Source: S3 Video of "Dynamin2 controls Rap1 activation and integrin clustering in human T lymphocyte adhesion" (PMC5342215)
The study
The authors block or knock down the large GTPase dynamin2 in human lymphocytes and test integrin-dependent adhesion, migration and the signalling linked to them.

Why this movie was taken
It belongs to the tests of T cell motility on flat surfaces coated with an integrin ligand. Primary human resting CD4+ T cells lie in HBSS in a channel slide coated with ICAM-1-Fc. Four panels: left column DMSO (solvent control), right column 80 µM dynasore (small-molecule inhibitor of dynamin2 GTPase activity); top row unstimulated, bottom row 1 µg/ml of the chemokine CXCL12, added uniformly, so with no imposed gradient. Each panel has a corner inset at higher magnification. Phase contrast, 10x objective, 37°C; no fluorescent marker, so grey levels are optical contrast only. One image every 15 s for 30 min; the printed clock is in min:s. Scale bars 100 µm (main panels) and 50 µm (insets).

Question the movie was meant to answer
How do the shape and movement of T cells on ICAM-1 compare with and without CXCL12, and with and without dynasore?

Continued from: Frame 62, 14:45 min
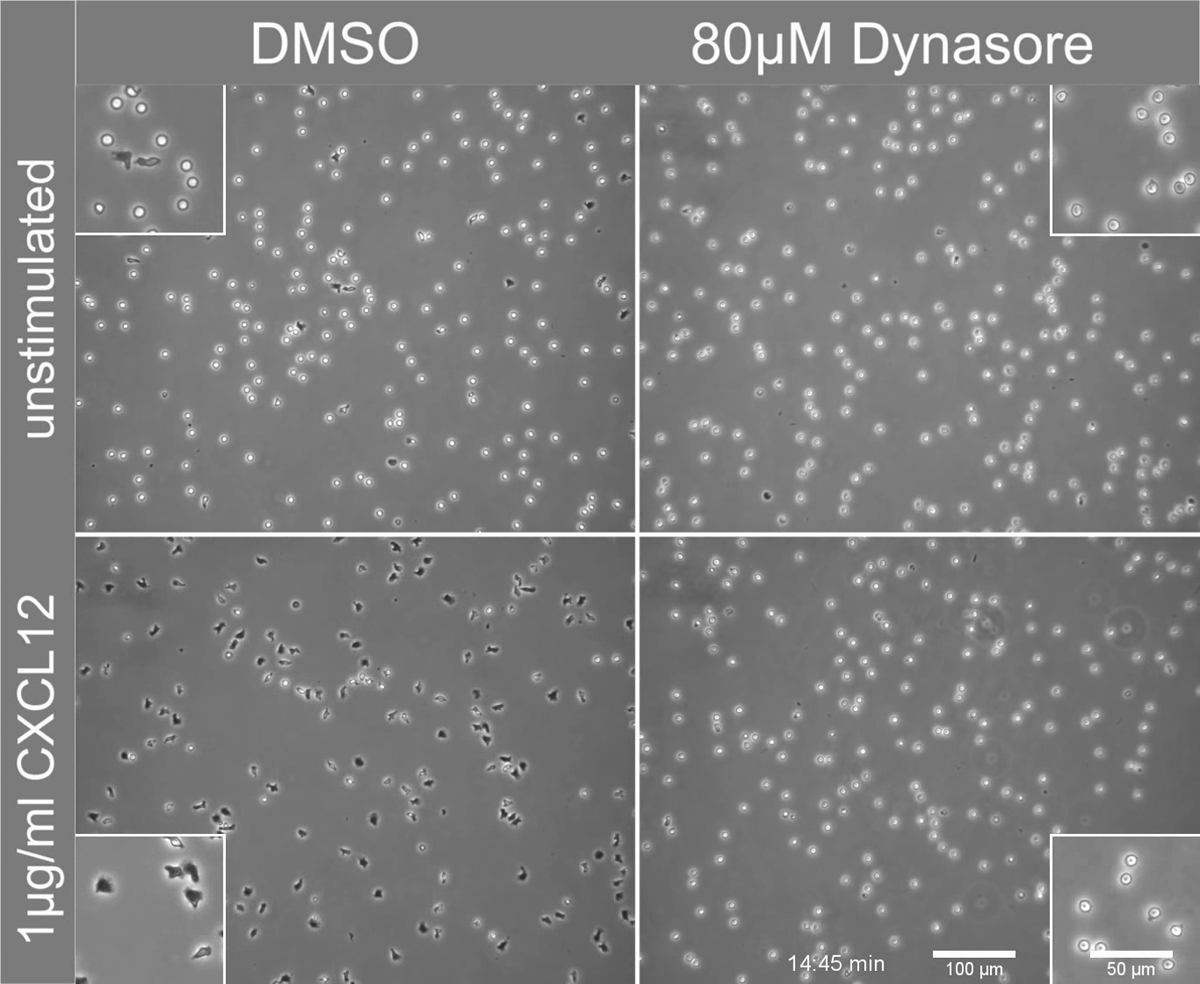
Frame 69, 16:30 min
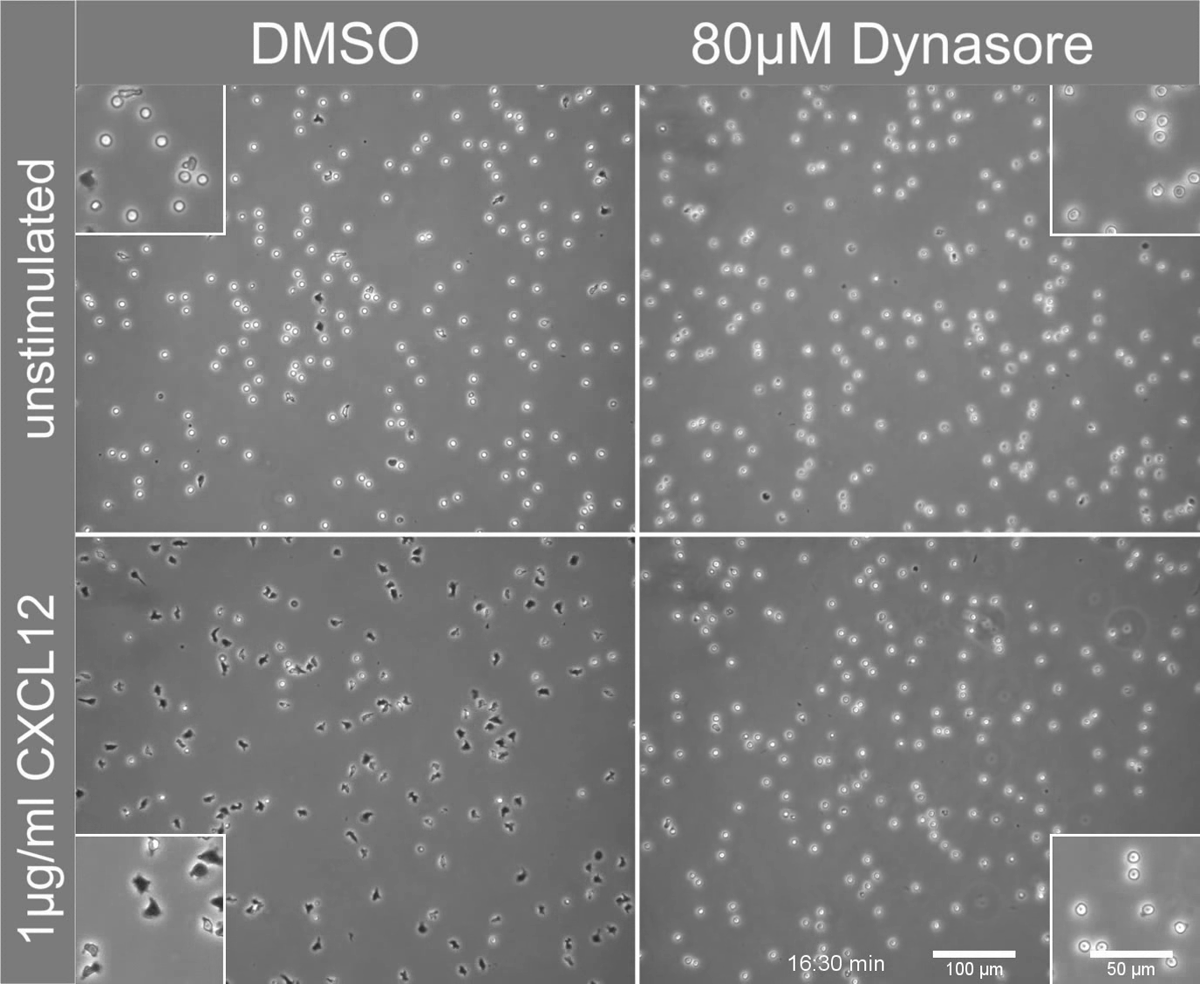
Motile control cells can meet and part without becoming locked together, even without added chemokine. The two stretched cells in the unstimulated inset crawl off in opposite directions, each covering roughly 25 µm by 16:30 (about 14–15 µm/min). One reaches a pair of round cells, which shift by several micrometres but stay unpolarised. The crawler may nudge them, but round cells far from any crawler wander almost as much, so random motion of unbound cells is enough to explain the shift.

With CXCL12, the compact central cluster opens out: spread cells move away, while a few round, phase-bright cells remain nearby. Other groups form to either side, so crowding is redistributed rather than growing into one stable aggregate, and any LFA-1–ICAM-1 bonds between cells appear reversible. One cell at the edge of the population stays stretched from about 15:30 with little net movement, ending with a thin tail, probably because its rear adhesion releases slowly.

Dynasore-treated cells remain round and drift only slightly, with or without CXCL12; the block still holds.

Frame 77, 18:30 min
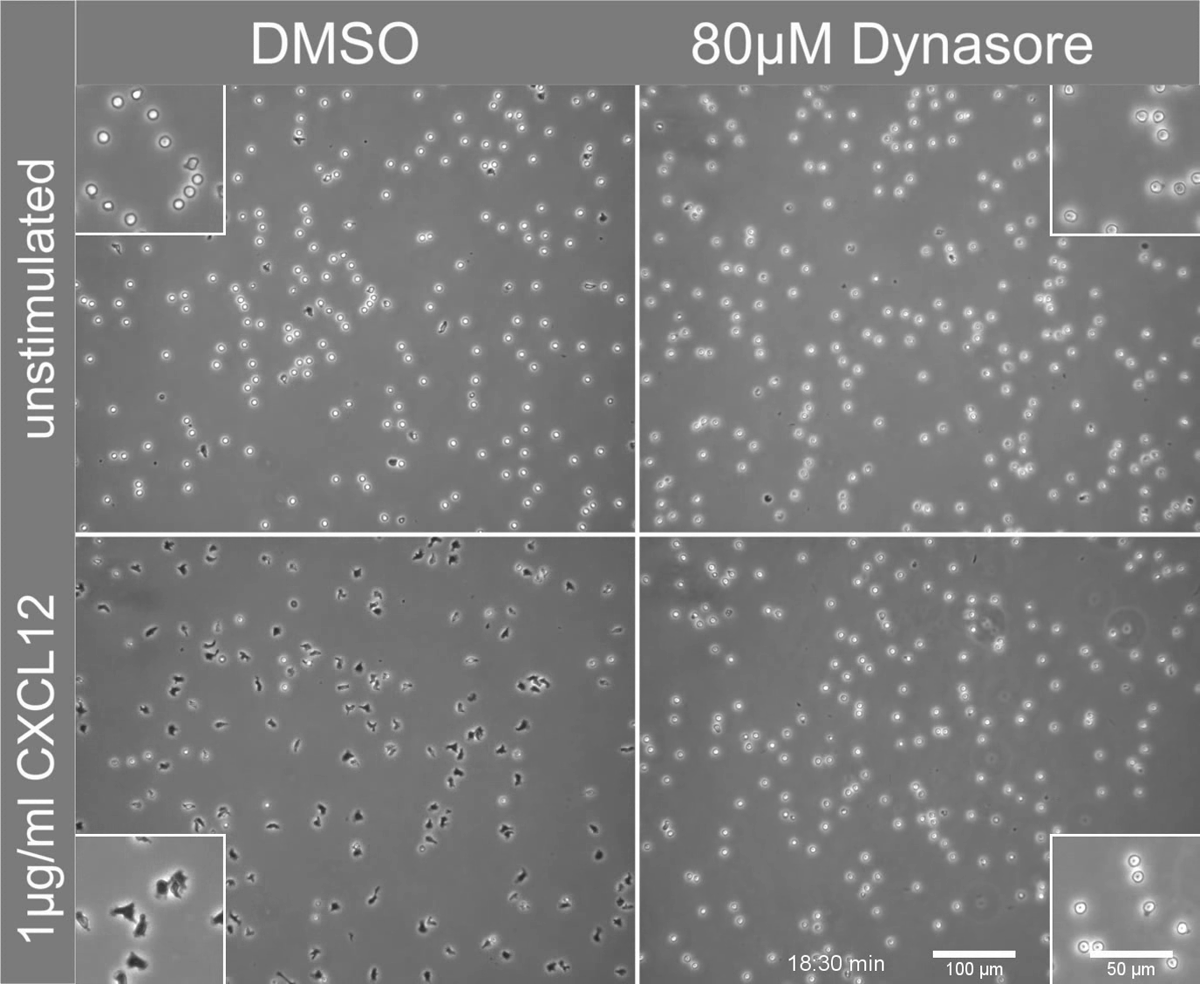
Chemokine-treated control cells release one another as readily as they gather. The crowd to one side of the field centre tightens until about 17:15, then opens into a loose, elongated string by 18:15 as its members crawl apart. Meanwhile a new compact knot forms nearby by 18:30, and several cells draw together in the inset. This again fits weak, reversible contacts, or simple collisions, among cells whose substrate adhesions keep turning over. The cell with the thin tail keeps it through 17:15; the tail thins at 17:30 and is gone by 17:45, about two minutes after the cell first stretched. This supports slow rear release: probably its last LFA-1 bonds gave way and myosin II pulled the tail in.

Without CXCL12, motility proves reversible. In the inset, one of the two crawlers that parted narrows from a broad dark shape, keeps a dark tail at 18:00 and is nearly round by 18:15, probably as it loses LFA-1 contact with the surface. The other lingers beside round cells, which shift about 4–7 µm and stay unpolarised. Elsewhere a dark, irregular control cell hardly moves, so a dark outline alone does not identify a migrating cell.

Dynasore-treated cells remain round and nearly stationary in both conditions.

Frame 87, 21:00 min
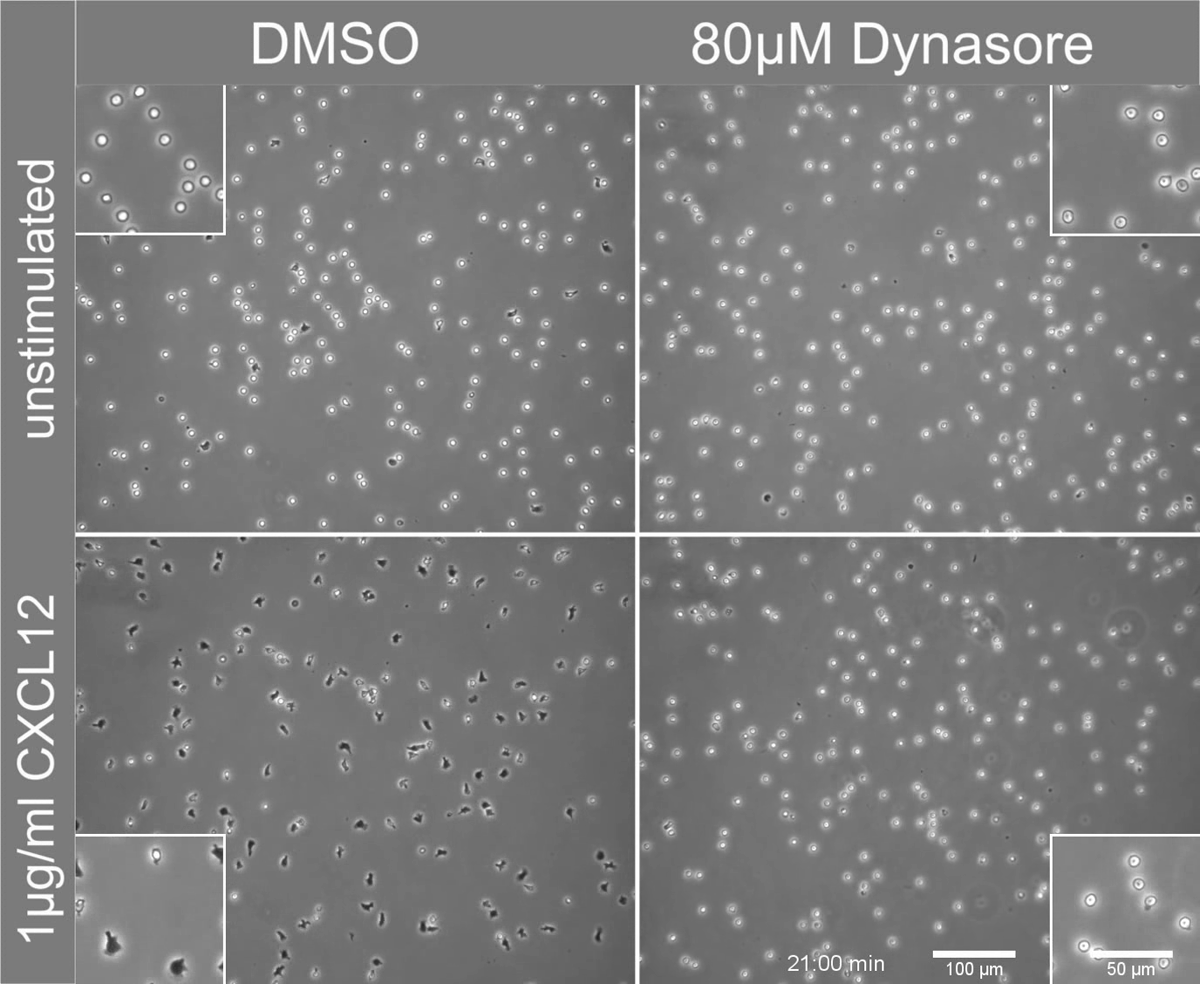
CXCL12-treated control cells are still making and undoing contacts after 21 min of recording. The knot formed at 18:30 stretches into a row by about 19:00 and disperses by 19:45. Near the middle of the field, another crowd with phase-bright outlines tightens around 20:15 and is opening by 21:00. Most of the inset's cells crawl away, while a few round cells elsewhere stay near their places as movers pass. Continued dispersal is easiest to explain if adhesions to both substrate and neighbours are short-lived.

Without CXCL12, the second inset crawler also rounds up, between 19:00 and 19:30, beside its neighbours, and stays round. Both cells of the earlier crawling pair have now stopped, so motility is a reversible state even without chemokine, probably ending as LFA-1 adhesions or polarised actin assembly are lost.

Dynasore-treated cells stay round, with or without CXCL12. In the unstimulated inset, several drift about 5–7 µm in different directions. Flow would carry them together and tethers would confine them, whereas these steps are random and keep adding up, so the cells are probably unattached and moved by thermal motion. The block on chemokine-driven crawling still holds.

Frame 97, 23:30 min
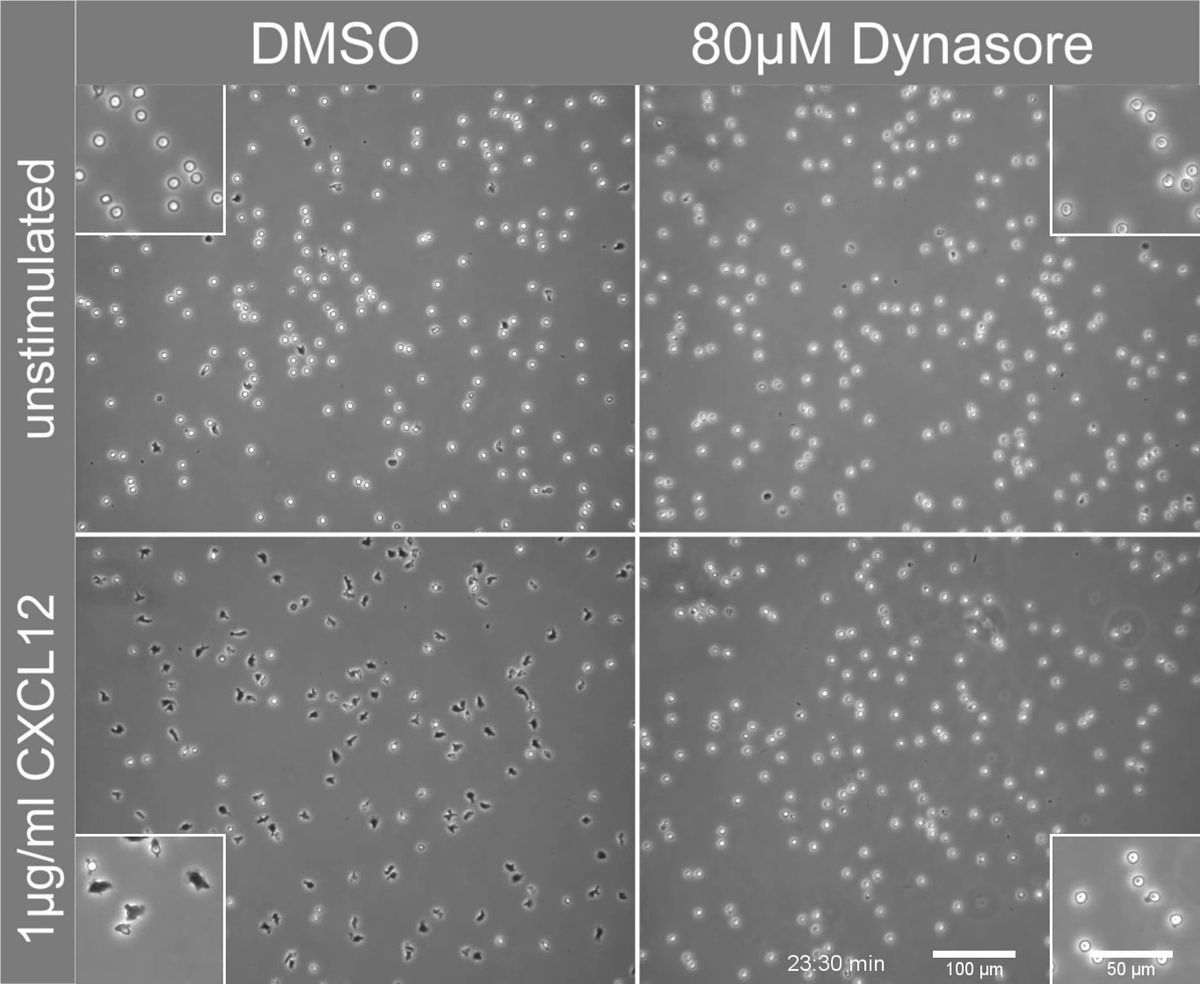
Control T cells enter the motile state as well as leave it without added chemokine. Below the crowded part of the unstimulated field, a round cell stays in place until about 22:30, starts to open out by 23:00 and is dark and irregular by 23:30, roughly 7 µm away. Together with the earlier rounding, this shows switching in both directions, perhaps as LFA-1 engagement and actin polarity cross a threshold. In the inset, one irregular cell crawls across a corner from 22:45, but the crawler that rounded up has not restarted.

With CXCL12, spread cells keep crawling: the central crowd loosens, a chain forms to one side, and several newcomers gather in the inset. One dark inset cell draws up into a phase-bright ball with short processes at 21:30 and is spread again by 21:45, so even in chemokine the flattened state can collapse and recover within 30 s. One phase-bright cell stays elongated almost in place, but another travels about 20 µm, so a cell can polarise and crawl without spreading fully. Round cells elsewhere shift by only several micrometres.

Dynasore-treated cells stay round and shift at most about 5–7 µm in the insets; CXCL12 still evokes no crawling.

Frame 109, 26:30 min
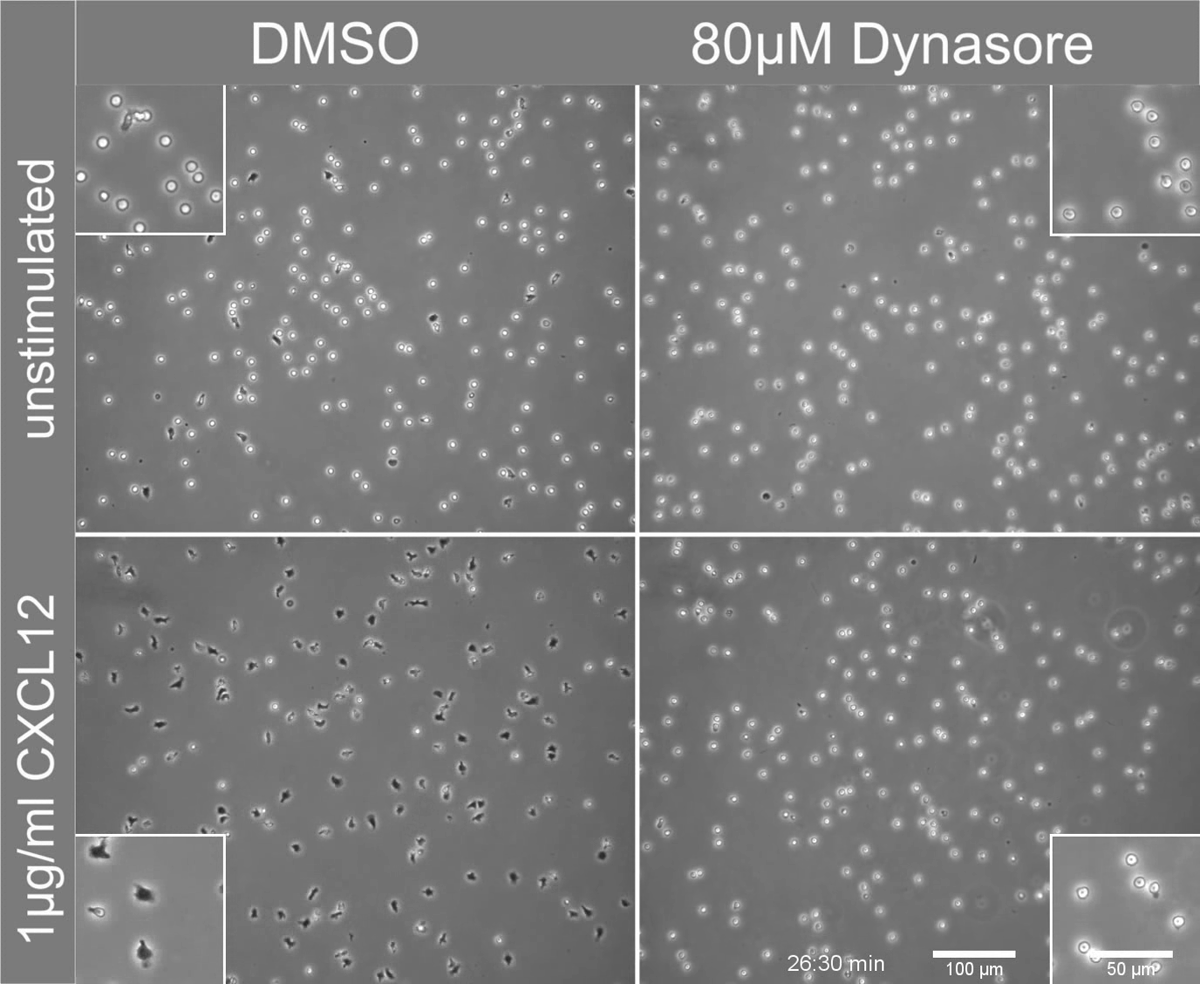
CXCL12-treated control cells can hold a direction for a minute or more even though uniform chemokine gives them no external cue. In the inset, a spread cell travels nearly straight for about 34 µm in 1.5 min (roughly 23 µm/min) before leaving the magnified area by 25:15. Steady travel suggests a self-maintained front and rear, probably with actin polymerisation and new LFA-1 bonds at one end and myosin II-driven release at the other. Persistence is not fixed, however: another cell turns back on itself while three touch and overlap, and after they separate from about 25:15 a spread cell sets off at about 20 µm/min while a phase-bright one stays nearby. Elsewhere a row of partly phase-bright cells forms left of centre and is looser by 26:30, while a round pair below it shifts only slightly.

Without CXCL12, two irregular control cells appear at the inset's edge from 25:15 and move in; one may be a round cell that had sat at that edge and polarised. They lie overlapped, then separate by 26:30 beside neighbours that stay round. The crawler that rounded up earlier is still round.

Dynasore-treated cells stay round; one unstimulated inset cell drifts about 10 µm without polarising, as an unattached cell could, while those with CXCL12 shift only a few micrometres.

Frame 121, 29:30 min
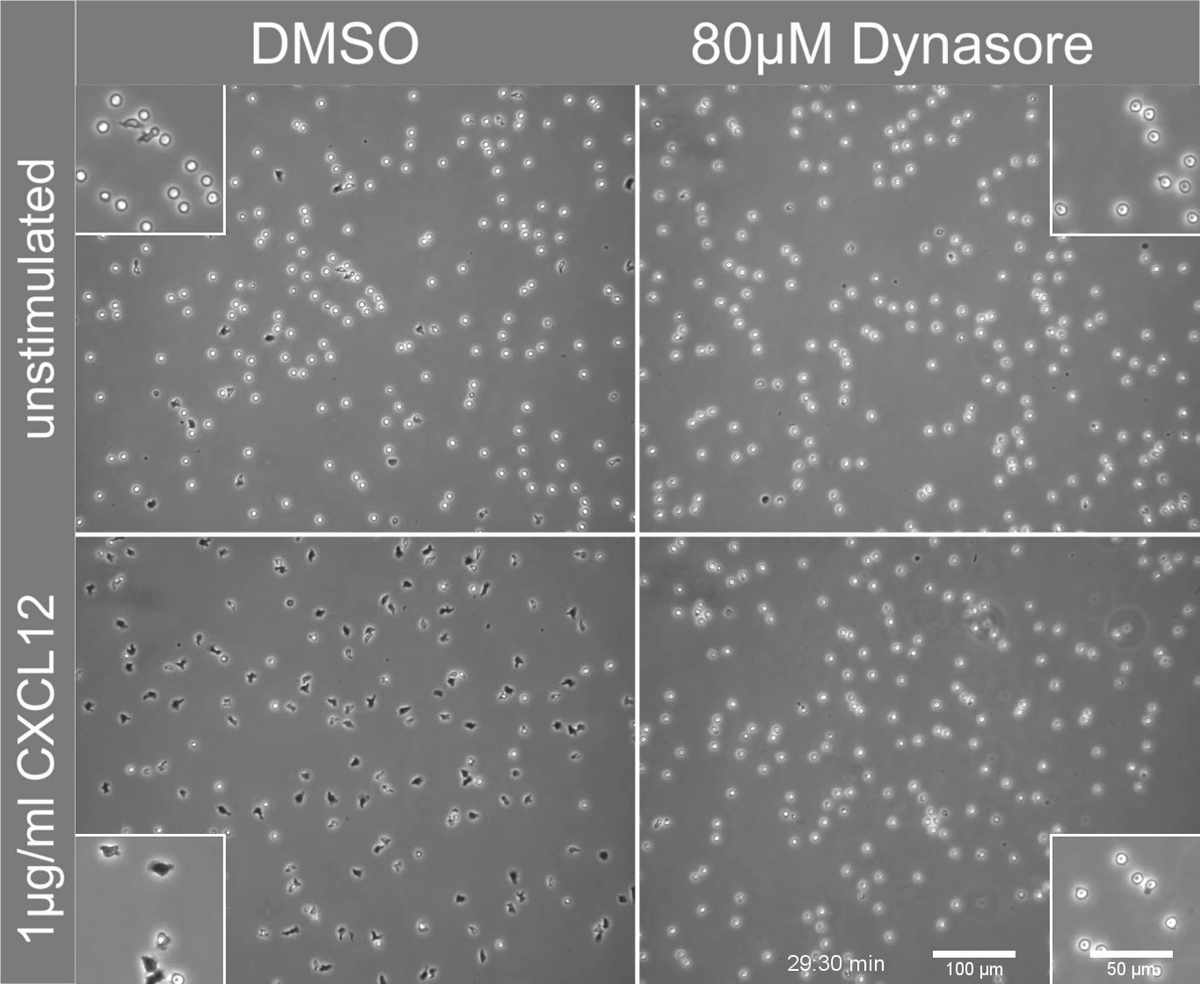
CXCL12-treated control cells are still polarised and crawling at 29:30, so CXCR4 signalling, LFA-1 turnover and actin remodelling probably keep going for nearly the whole half hour. In the inset, one spread cell enters from the side and follows a curved path of about 60 µm in 2.5 min (roughly 24 µm/min), ending only about 35 µm from its start. It probably steers by shifting its actin-driven front, since uniform chemokine gives no heading. Its spread neighbour collapses in place between 28:30 and 28:45 into a phase-bright body with short processes and is broader again only at 29:30, so adhesion can be lost and regained without chemokine changing. The row left of centre thins out as members leave, while a round cell beside it shifts very little.

Without CXCL12, the two irregular inset cells have moved apart, one by about 12 µm, and none of their round neighbours has polarised.

Dynasore-treated cells remain round, drifting about 5 µm in differing directions. Dynasore thus prevents CXCL12-driven spreading and crawling throughout; attributing this to dynamin2 needs the knockdown, and excluding toxicity needs a viability or washout test.

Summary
T cells crawl on ICAM-1 by coupling LFA-1 adhesion to actin-driven protrusion and myosin II contraction. In other work, CXCL12 switches this machinery on through CXCR4, Gi and Rap1; phase contrast shows only the resulting shapes and movements. CXCL12-treated control cells were already mostly flattened and irregular at 00:00 and kept crawling to 29:30 without a shared direction, as expected for uniform chemokine. About two-thirds of them moved more than 6 µm in any minute, against about 6% of unstimulated control cells and 1% of dynasore-treated cells. Some inset cells reached 20–24 µm/min. Cells gathered and separated again, notably around 13:15–16:30, so contacts did not lock them together. Spread cells could collapse into a phase-bright body and re-extend (21:30, 28:45). Without CXCL12, a minority crawled, and single cells started (02:15, 12:15, 23:30) or stopped (18:15, 19:30). Dynasore-treated cells stayed round with or without CXCL12. They wandered about 2 µm per minute and 10–15 µm over the whole recording, exactly like round control cells, in the way unattached spheres move by thermal motion.

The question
The movie answers the descriptive question clearly. CXCL12 converts most control cells from round and merely diffusing to spread, constantly remodelling and crawling; dynasore prevents both changes. The 00:00 frame shows the shape difference, comparison with 01:15 and 06:00 shows movement, and 14:45 to 29:30 show that neither state reverses across the population. The mechanism is answered only partly. Onset of the response preceded recording, and each condition is one field. Dynasore also stops membrane ruffling and destabilises F-actin independently of dynamin (PMC4396812), so dynamin2 needs the knockdown. Free wandering argues that most round cells are unbound; in the study's flow movie, far fewer dynasore-treated than control cells arrest, and those that do stay round.

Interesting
1. Dynasore-treated cells also lack the crawling minority seen in unstimulated controls. The block may therefore lie in shared adhesion or actin machinery rather than only in CXCR4 signalling. Simple toxicity is less likely, because in the study's 3D collagen movie dynasore-treated cells with CXCL12 still change shape and move. That points to adhesion more than to protrusion itself. Confidence is moderate. Test whether Mn2+ or an LFA-1-activating antibody restores spreading, with viability staining and dynamin2 knockdown.

2. Some control cells crawl without CXCL12, while some stay round in its presence. Individual cells switch both ways within 15 s to about a minute, and one switched on about 30 µm from the nearest crawler in its inset, so contact is not required. Naive or memory state or CXCR4 level may set how often a cell switches; that cause is unknown. Track cells for longer, then stain for CD45RA/RO, CXCR4 and active LFA-1.

3. Round cells behave as free diffusers: their spread grows in proportion to time from 15 s to 27 min, with a diffusion coefficient of about 0.03 µm²/s, near that expected for a cell-sized sphere close to a wall. Only a few are fixed, and crawlers add little by pushing. Confidence is high for weak or no attachment. Passive wandering could thus serve as a label-free adhesion readout; test it with LFA-1-blocking antibody, Mn2+ and inert beads of the same size.

